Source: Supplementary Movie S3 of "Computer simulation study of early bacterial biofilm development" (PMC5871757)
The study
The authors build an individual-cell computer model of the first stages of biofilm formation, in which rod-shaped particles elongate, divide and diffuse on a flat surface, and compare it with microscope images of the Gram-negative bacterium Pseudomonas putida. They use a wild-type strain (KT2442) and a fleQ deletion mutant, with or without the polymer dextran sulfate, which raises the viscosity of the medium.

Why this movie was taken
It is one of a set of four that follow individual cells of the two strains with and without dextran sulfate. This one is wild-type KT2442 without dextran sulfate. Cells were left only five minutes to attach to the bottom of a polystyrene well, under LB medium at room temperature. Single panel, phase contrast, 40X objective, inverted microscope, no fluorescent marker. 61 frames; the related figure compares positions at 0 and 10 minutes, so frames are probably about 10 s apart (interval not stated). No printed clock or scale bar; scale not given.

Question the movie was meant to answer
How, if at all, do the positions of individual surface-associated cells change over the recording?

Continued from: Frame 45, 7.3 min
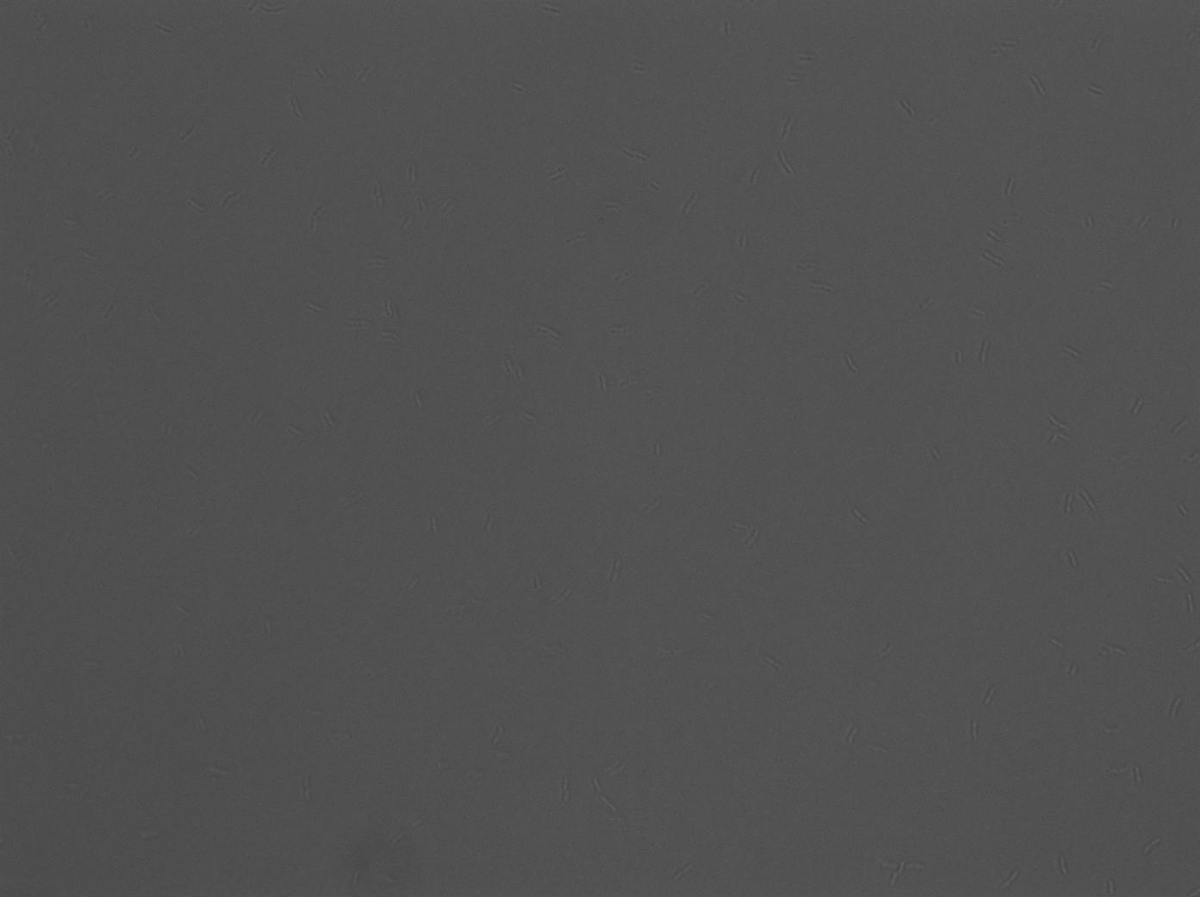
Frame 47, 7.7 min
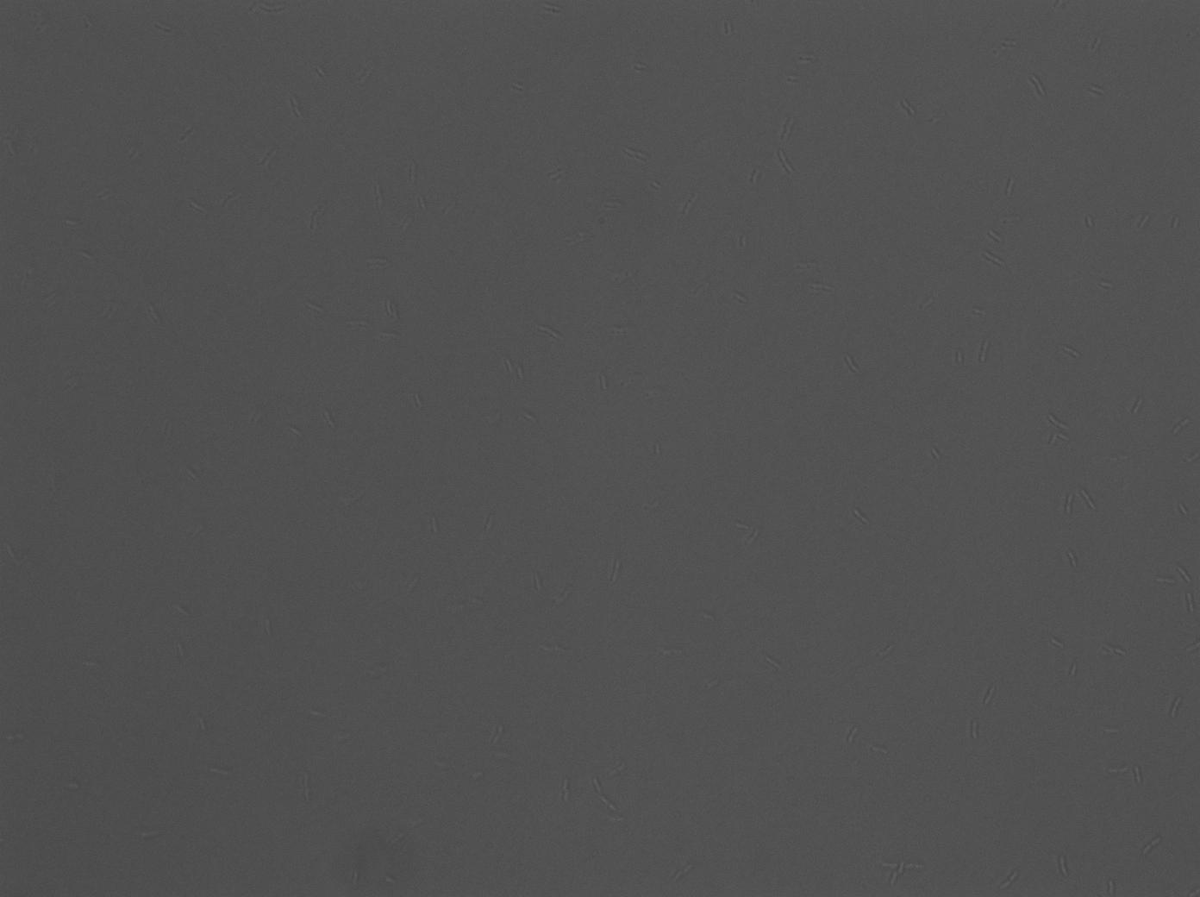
The founding *P. putida* cells did not visibly rearrange over these 20 seconds, taking the hold to about 7.7 minutes. Near the right edge, the V-shaped pair, the crossed group above it and the scattered lone rods keep their places, angles and spacing at both steps. Neighbouring rods still point in many directions and none turns toward a common one, so there is no sign of flow or cell-to-cell contact reorienting them. Each cell probably keeps the angle at which it bound, held at several points, perhaps through LapA.

Along the lower left and bottom, several rods lying nearly level have sharpened together, while some slanted rods at the upper left have dimmed. Independent arrivals would be unlikely to share one angle, so the orientation-dependent focus effect already described explains this better than exchange with the liquid. No swimming, pivoting, departure or division is clear.

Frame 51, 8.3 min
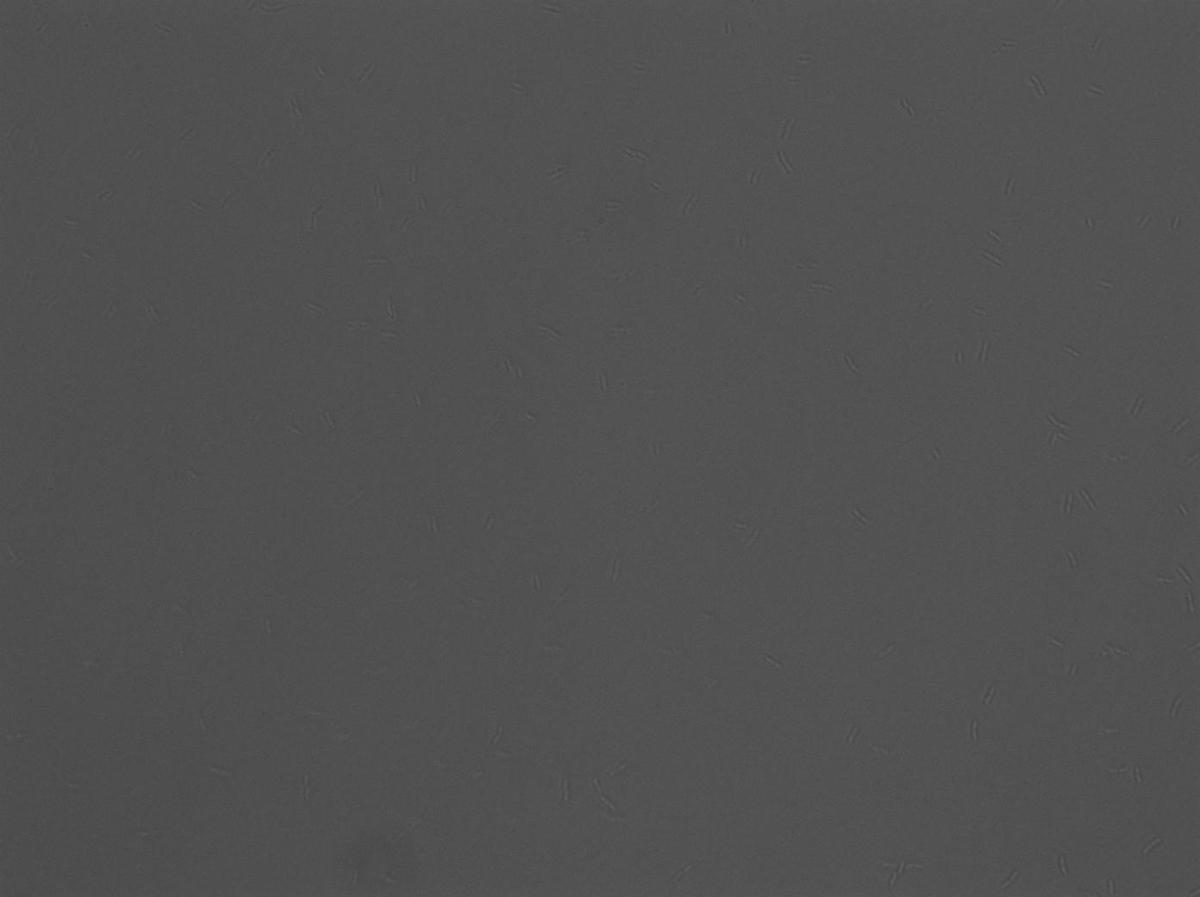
The founding *P. putida* cells keep growing without moving, so the hold now reaches about 8.3 minutes. Around the centre, the lone rods, the neighbouring pair and the angled pair keep their places, angles and spacing at every step, as do the V-shaped pair and crossed group near the right edge.

Elongation continues at about 2 percent per minute. If the frames are 10 seconds apart, cell length would double in roughly half an hour, which is fast for room temperature, so the cells are clearly well fed. At that pace a few tens of the roughly 180 rods could have finished dividing by now. None has visibly parted, but that does not show that division has stopped: sisters bound to the plastic, probably through LapA, could finish separating their walls while still lying end to end, and would look like one pinched rod at this resolution.

Slanted rods at the upper left have sharpened slightly at their old sites, while level ones along the lower left have dimmed. This reverses the change at 7.7 min and again favours focus over exchange with the liquid. No arrival or departure is clear.

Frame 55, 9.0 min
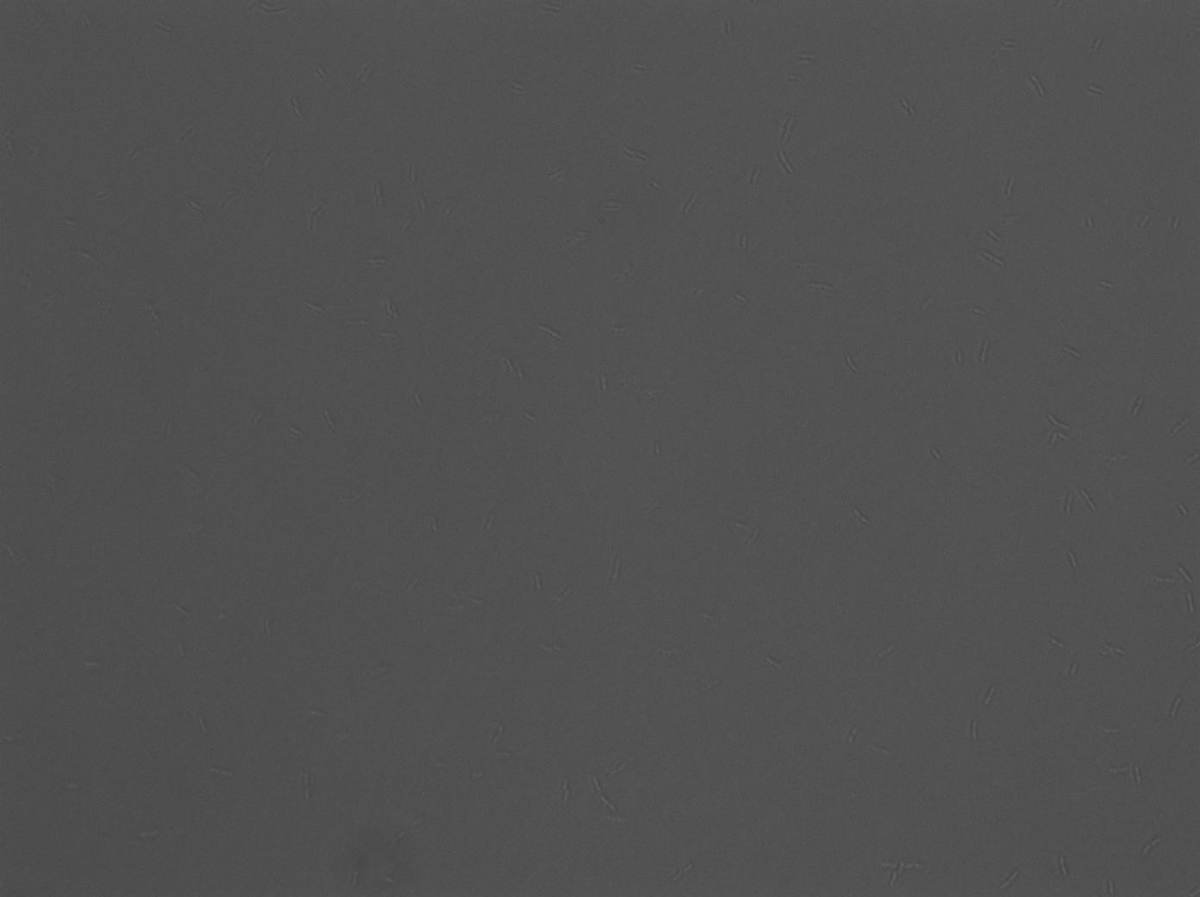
The founding *P. putida* cells did not visibly rearrange over these 40 seconds, so the hold now reaches about nine minutes, nearly the whole recording. Right of centre, the angled pair, the lone short and long rods around it, and the two neighbouring rods below keep their places, angles and spacing at every step, as do the V-shaped pair and crossed group near the right edge.

For a model in which newly settled cells diffuse across the plastic, this suggests that the wild-type surface-diffusion term should be close to zero on this timescale. Adhesion, probably through LapA, would then leave the early pattern set mainly by where cells landed and how they elongate and divide there. Slower creep over hours is not ruled out.

A small round body in the upper left gives a contrast: from about 8.7 min it drifts by roughly a rod length in 20 seconds past rods that do not move. It is probably suspended, but whether it is a cell is unclear. A nearly level rod at the lower left has sharpened at a site occupied from the start, so it is not an arrival. No departure or completed division is clear.

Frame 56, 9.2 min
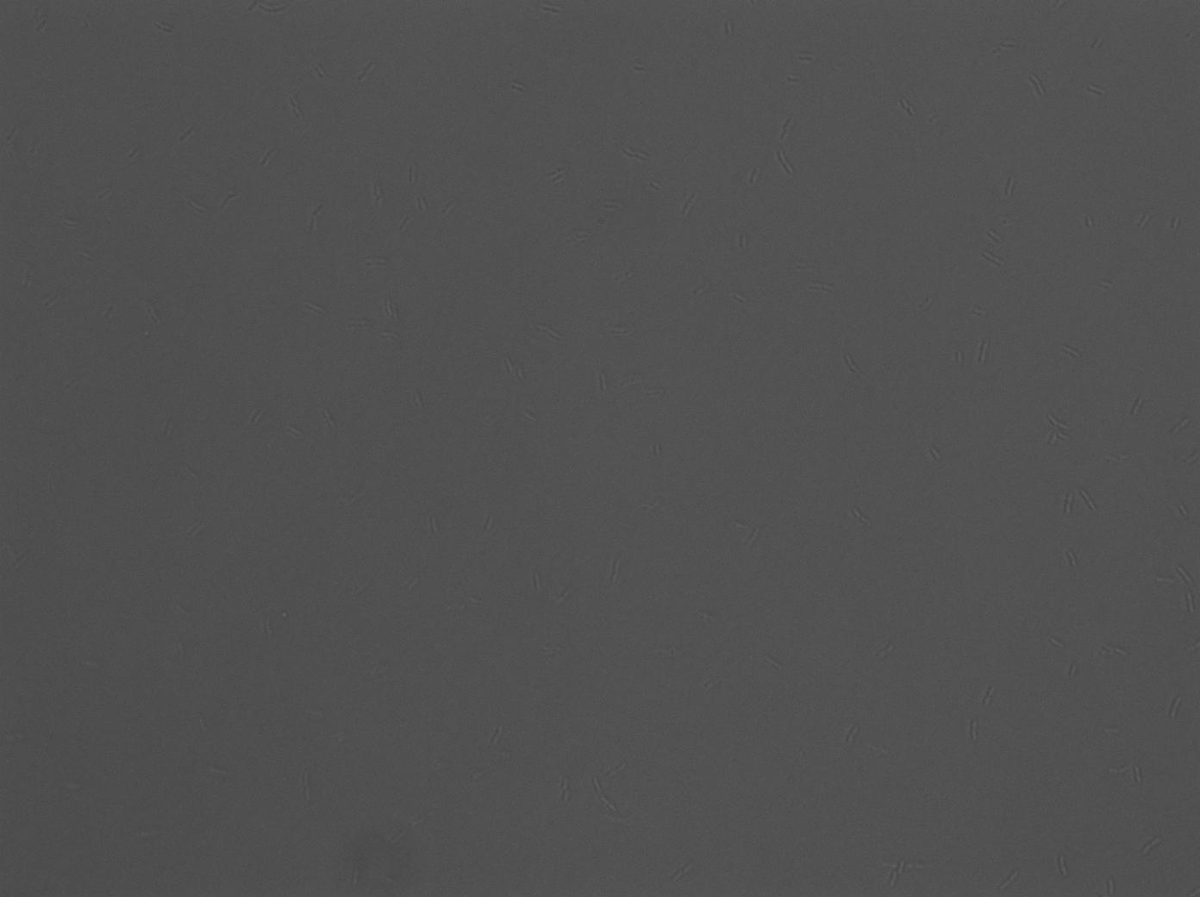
The founding *P. putida* cells did not visibly rearrange over these roughly 10 seconds, so the hold now reaches about 9.2 minutes. Near the right edge, the V-shaped pair, the crossed group above it and the scattered lone rods keep their places, angles and spacing, which still fits adhesion at several points, probably through LapA.

On the left, many rods sharing one slant have sharpened together, several at sites where they were already faint, while nearly level rods at the lower left have dimmed, including the one noted at 9.0 min. Cells leaving or landing would not sort themselves by angle, so a focus effect remains the better explanation. At the left edge, the visible slant seems to switch direction. This is probably two fixed neighbours at different angles trading contrast, because V-shaped pairs have lain there from the start. It differs from the lower-left pivots at 0.8 and 2.3 min, where one rod turned and then kept its new angle for many frames.

The small round body in the upper left drifts on by most of a rod length. No division is clear.

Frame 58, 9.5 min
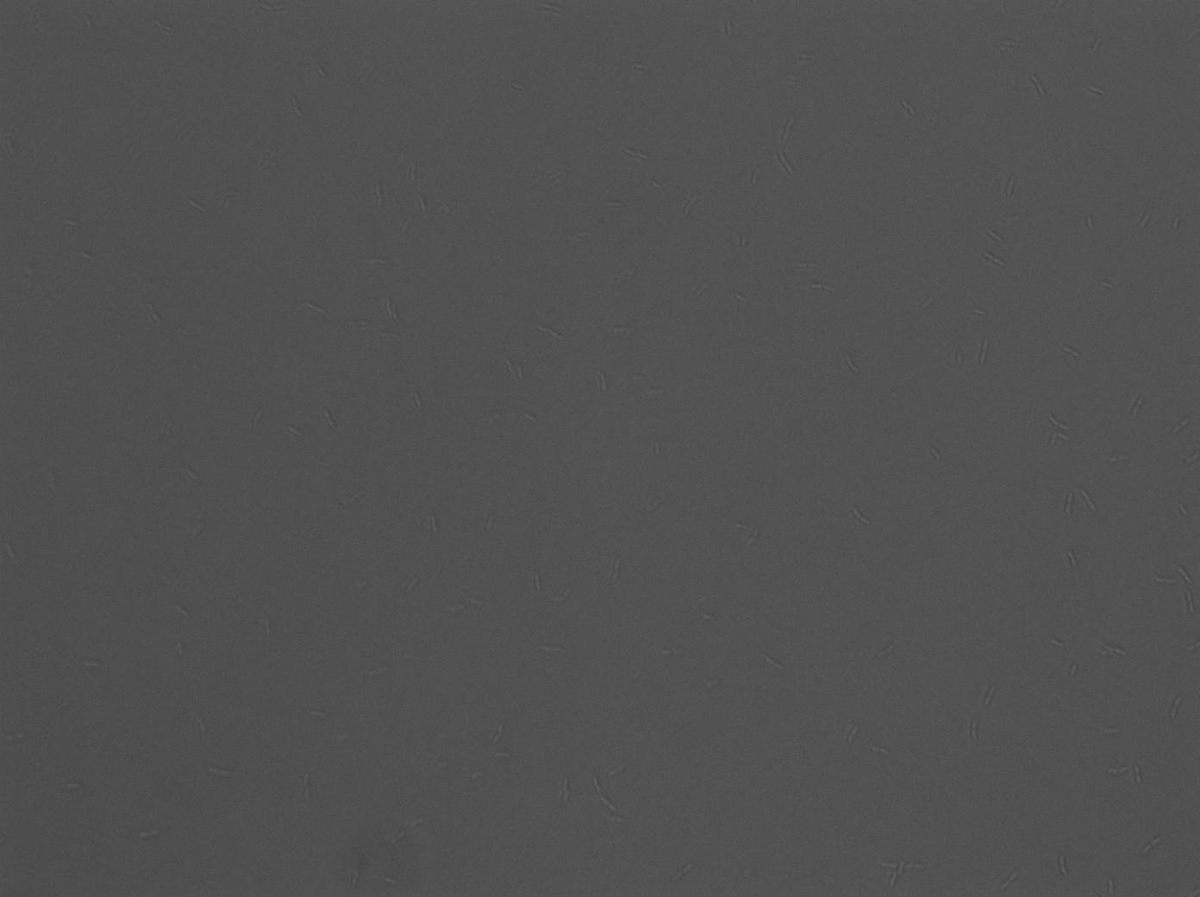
The founding *P. putida* cells did not visibly rearrange over these roughly 20 seconds, so the hold now reaches about 9.5 minutes. Right of centre, the lone short and long rods and the angled pair keep their places, angles and spacing at each step, as do the crossed group and V-shaped pair near the right edge. Adhesion at several points, probably through LapA, still fits best.

At the left edge, the visible slant has switched back. It did so just as other rods with the 9.2 min slant dimmed across the upper left and nearly level rods sharpened along the lower left, again including the one noted at 9.0 min. A cell swinging on a single anchor would have no reason to keep time with distant cells, so two fixed neighbours trading contrast is the stronger reading.

The small round body in the upper left drifts about two more rod lengths toward the left edge, mostly in one direction. A weak current in the liquid could carry it, yet the rods around it are not dragged. No arrival, departure or division is clear.

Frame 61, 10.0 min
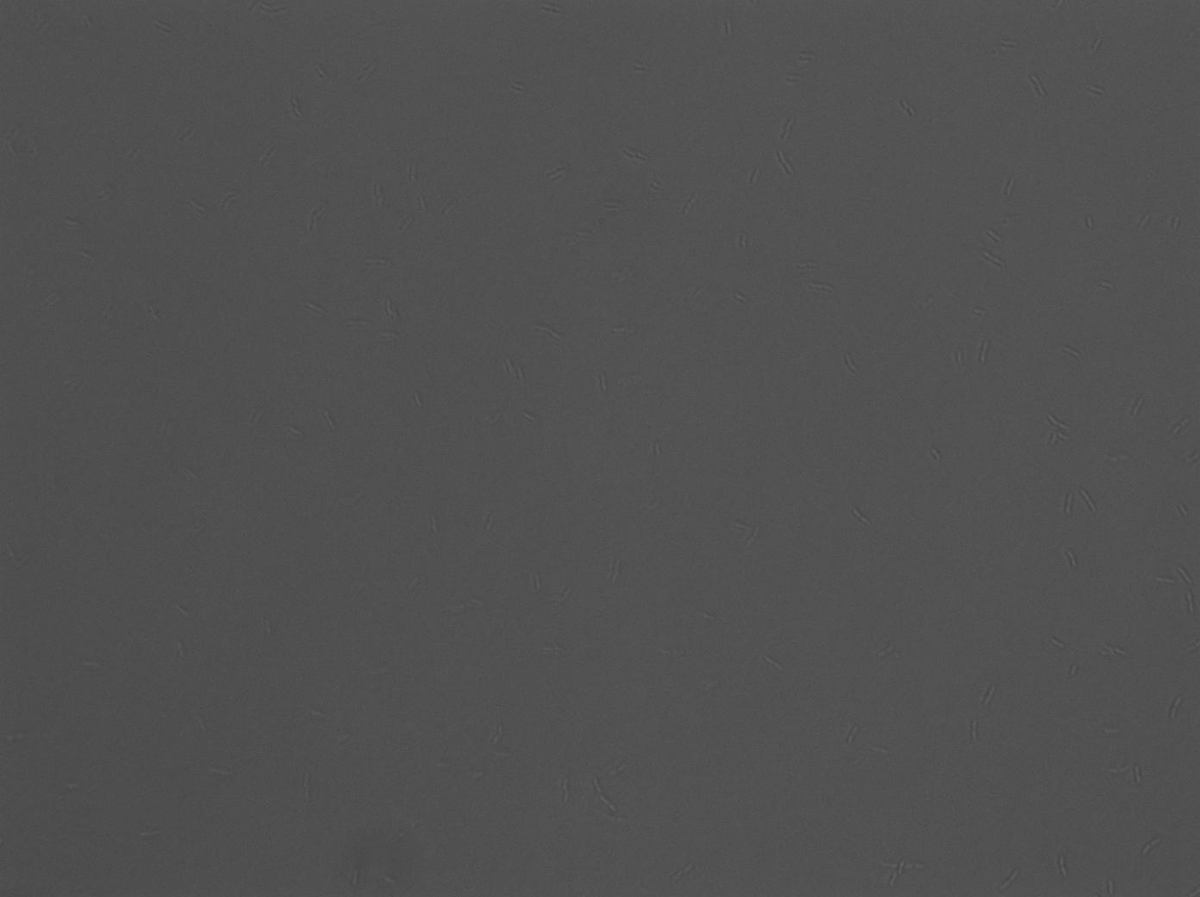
The founding *P. putida* cells did not visibly rearrange over these last 30 seconds, so the hold spans the whole recording of about ten minutes. Right of centre, the angled pair and the lone short and long rods around it keep their angles and spacing. A very slight shift near 9.8 min moves these cells together and then reverses, so it belongs to the imaging rather than to cells creeping.

For the movie's question, wild-type cells in unthickened medium stay where they landed: every rod present at the start still occupies its site. Only a loosely anchored short rod at the lower left and one near the upper right edge turned in place. The cells grew meanwhile, and several long rods now show a deeper waist or a sharper bend at the middle than at mid-recording, as cells about to separate would. Five minutes of contact was enough for lasting attachment, probably through LapA, though this movie alone cannot separate LapA from nonspecific sticking. In other work, wild-type cells were likewise immobile on polystyrene while *fleQ* mutant cells showed Brownian motion (PMC5026340).

Slanted rods at the upper left have sharpened again while level ones at the lower left have dimmed, repeating the focus effect. No arrival, departure or completed division is clear.

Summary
Wild-type *P. putida* begins a biofilm when single rods reach a surface and hold on. From other work, polar flagella bring cells there, and the adhesin LapA secures them unless falling c-di-GMP frees the protease LapG to cut it away (PMC5741744).

At 0.0 min, about 180 mostly separate rods already lie flat on the plastic at mixed angles, some pinched or in V-shaped or crossed groups. To 10.0 min, every one keeps its site, and nearly all keep their angle. Two short rods turn in place: one near the upper right edge by about 50 degrees by 0.3 min, and one at the lower left by about 60 degrees or more around 0.8 and again at 2.3 min. Fixed angles elsewhere suggest contact at several points, probably through LapA, though nonspecific sticking could contribute.

The rods also grow while they hold. From about 3.5 to 9 min they lengthen by about 12 percent, near 2 percent per minute, at constant width, and several long rods deepen their waists. No rod arrives, leaves or visibly completes division. Focus drift faded and revived rods at fixed sites throughout.

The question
Individual surface-associated cells essentially do not change position over the recording. The 0.0, 4.7 and 10.0 min frames show this best: near the right edge, the V-shaped pair, the crossed group above it and the scattered lone rods keep the same arrangement, and the angled pair right of centre does too. Between about 3.5 and 9 min, the middle of a typical rod moves by only one or two percent of its length, even as its ends extend.

From about 8.7 min, a small round body in the upper left drifts by four or five rod lengths among rods that stay still, so real motion would have been seen. In the *fleQ* mutant movie without dextran sulfate many cells do wander, and in other work *fleQ* cells on polystyrene show Brownian motion while wild-type cells are immobile (PMC5026340). Brief excursions between frames, and creep far below a cell length, cannot be excluded.

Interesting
1. Anchored rods lengthen about 2 percent per minute around a fixed middle. If frames are 10 seconds apart, that is a doubling in roughly half an hour, fast for room temperature. Either the adhesive contacts slide or renew as the wall grows, or they are few and central. I am confident of the elongation, less of the rate, because the interval is not stated. Timestamped, focus-locked imaging with labelled LapA would test this.

2. Many founders are pinched, paired or V-shaped at 0.0 min. Dividing cells may settle together, giving microcolonies a head start, or neighbours may have landed by chance. I am fairly sure of the shapes, not their origin. Membrane dye and a mix of two differently labelled strains would separate sisters from chance neighbours.

3. The only two cells seen to turn are short rods, though most short rods hold as well as long ones. The lower-left rod swings about a point nearer one end and rests at each new angle, as if a small anchor were gaining or losing extra contacts. I am confident of the turns, but two cells are too few to link them to length. Faster imaging with labelled flagella and LapA, plus a flagellar motor mutant, could show what drives them.

